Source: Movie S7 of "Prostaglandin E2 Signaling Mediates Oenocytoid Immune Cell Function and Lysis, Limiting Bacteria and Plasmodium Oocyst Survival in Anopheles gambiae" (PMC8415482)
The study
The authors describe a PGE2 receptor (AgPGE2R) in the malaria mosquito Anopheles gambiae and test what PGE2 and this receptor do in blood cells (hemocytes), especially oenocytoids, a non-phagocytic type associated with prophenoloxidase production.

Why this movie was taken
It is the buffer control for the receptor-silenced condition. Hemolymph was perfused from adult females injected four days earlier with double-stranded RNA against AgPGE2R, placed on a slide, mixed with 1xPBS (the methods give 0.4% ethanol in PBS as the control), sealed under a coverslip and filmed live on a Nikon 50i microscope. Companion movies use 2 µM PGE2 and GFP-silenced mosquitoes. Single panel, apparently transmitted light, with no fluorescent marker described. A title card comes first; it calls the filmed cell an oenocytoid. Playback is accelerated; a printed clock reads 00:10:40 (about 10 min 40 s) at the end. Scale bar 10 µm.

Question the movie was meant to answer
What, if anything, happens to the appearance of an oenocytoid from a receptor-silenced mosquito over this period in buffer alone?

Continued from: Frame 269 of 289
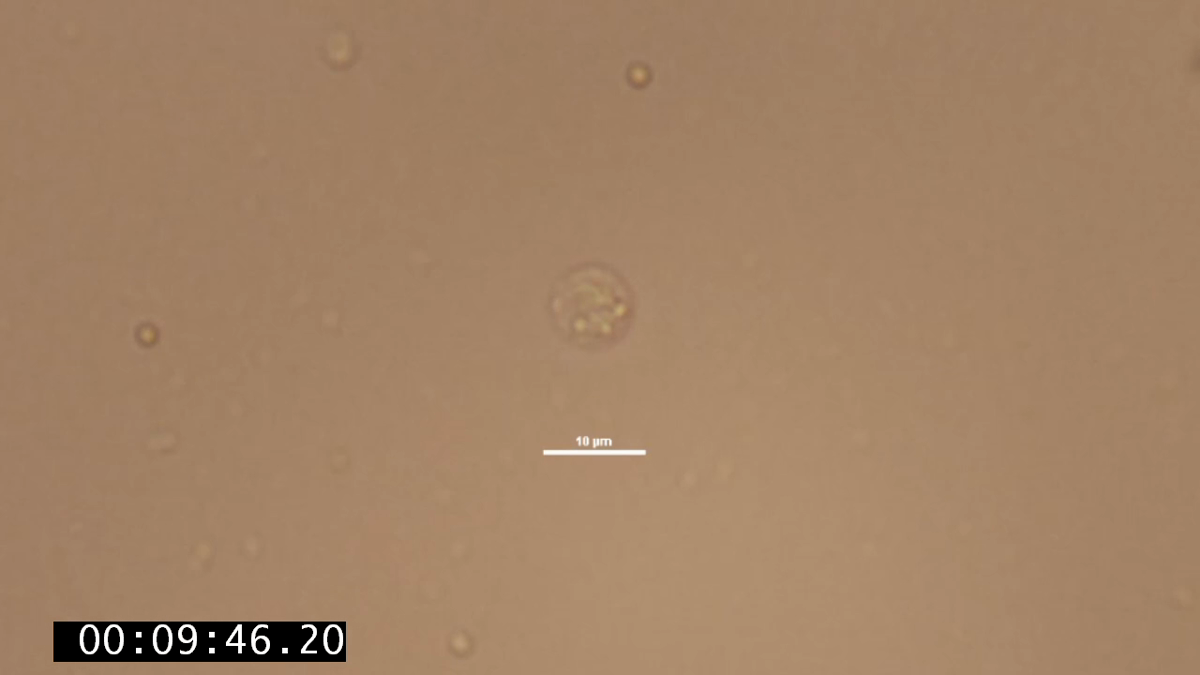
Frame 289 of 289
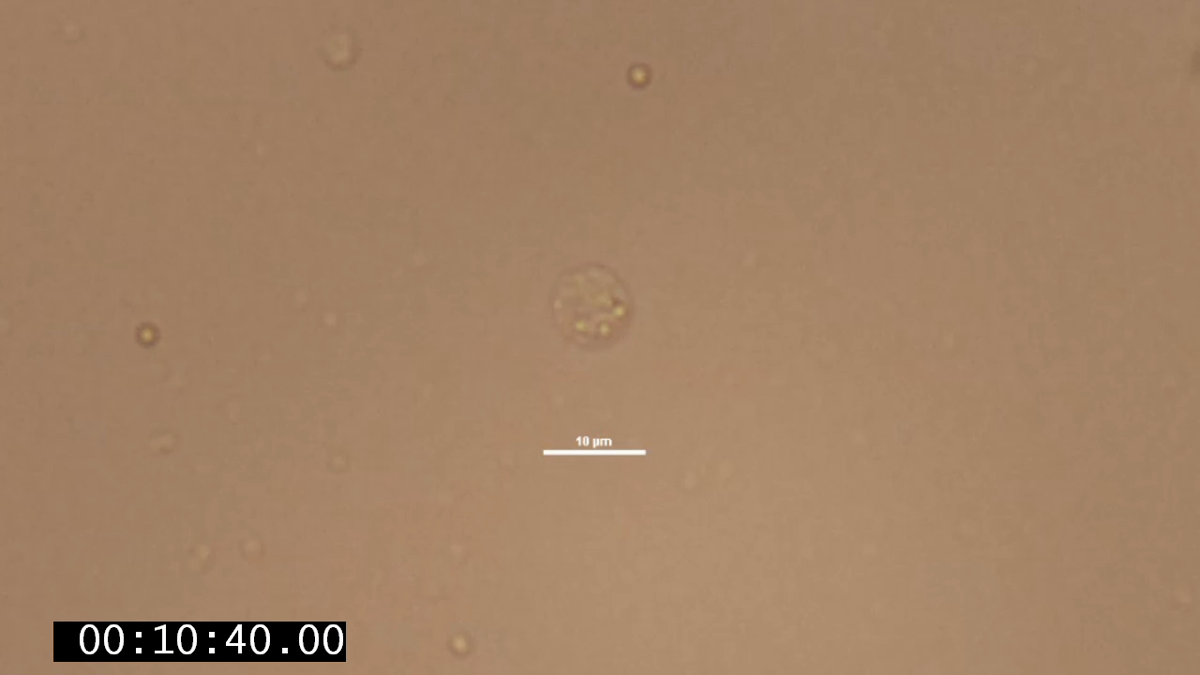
The oenocytoid ends the recording intact at 10 min 40 s, with no lysis, blebbing or visible discharge in buffer. Over these last 54 seconds it stays round, in place and just under 8 µm across, with a continuous but faint rim, so it neither enlarges further nor collapses. The main bright bodies remain separate along the same side, with no evidence of fusion, emptying or release.

The cell has nevertheless changed since the start. Its outline grew from about 6.3 to 7.8 or 7.9 µm, which would nearly double the volume of a sphere, and its rim lost well over half its contrast. Both changes hold when moments of similar focus are compared, so the cell has either taken up water and become more dilute, perhaps also losing some soluble protein, or spread and thinned on the glass.

This receptor-silenced cell therefore avoided overt rupture in buffer without remaining unchanged, and soluble proenzyme could have leaked unseen. One cell without PGE2 cannot show what the receptor does; that needs the companion movies.

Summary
Oenocytoids are hemocytes associated with prophenoloxidase, the precursor of a melanin-forming enzyme. In *Spodoptera*, PGE2 acts through its receptor and ion transporters to draw water into oenocytoids, which burst and release it [PMC7912528]. This cell came from a receptor-silenced female and received buffer without added PGE2, so the movie tests its stability without that trigger.

The oenocytoid began round and intact, about 6.3 µm across, and never visibly burst, blebbed or discharged its contents. It did enlarge slowly: 6.9 µm at 3 min 12 s, 7.1 µm at 5 min 38 s, 7.5 µm at 7 min 28 s and 7.9 µm by about 8 min 45 s, then level to 10 min 40 s. Its rim lost well over half its contrast, mainly after about 6 min 40 s. Repeated focus shifts, including at 96 s and around 6 min, changed the rim and granularity abruptly, but they do not explain these trends: at similar particle sharpness the cell is still wider and fainter-rimmed later. Three main bright bodies stayed on one side and never fused or left.

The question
The oenocytoid did not lyse or visibly release material in buffer, but its appearance changed: it grew wider and its rim faded. Frames 50 and 121 have similar focus and show 6.3 against 6.9 µm; frames 176 and 263, also similar, show 7.1 against about 7.9 µm with a much fainter rim. From start to end the increase would nearly double a sphere's volume. The same measurement on the GFP-silenced buffer control gives a steady 7.2 to 7.3 µm and a strong rim for over ten minutes, and an unsilenced buffer cell also holds its size over nearly seven minutes. In contrast, the GFP-silenced and receptor-silenced cells given PGE2 lose their smooth round outlines within about four minutes, which this cell never did. With one cell per movie, these differences could be cell-to-cell variation or handling rather than silencing. Soluble protein leakage would be invisible, and the knockdown is not confirmed here.

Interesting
First, the oenocytoid enlarges and its rim fades together, then stops. Slow water entry with dilution of the cytoplasm, possibly with protein loss, is the likeliest cause; flattening onto the glass would look similar from above. Confidence that the widening is real is high, that it is swelling moderate. Z-stacks or quantitative phase imaging, with a membrane-impermeant dye and several osmolarities, would separate these.

Second, the bright bodies stay on one side and stand out more as the surrounding cytoplasm fades. At least one probably appears dark or bright depending on focus. They could be granules, lipid droplets or vacuoles, perhaps displaced by a nucleus. I am confident that they are real structures and that the three main ones do not fuse, but not what they contain. Nuclear, lipid and acidic-organelle dyes, followed by prophenoloxidase immunostaining, would test identity.

Third, the cell never extends visible lamellae or filopodia, although it stays in place. This could reflect weak adhesion typical of its type, or impaired health or unsuitable buffer; the gradual enlargement makes stress more plausible. Filming marker-identified oenocytoids and granulocytes together on glass, in PBS and culture medium with a viability dye, and many cells per silencing condition, would help.

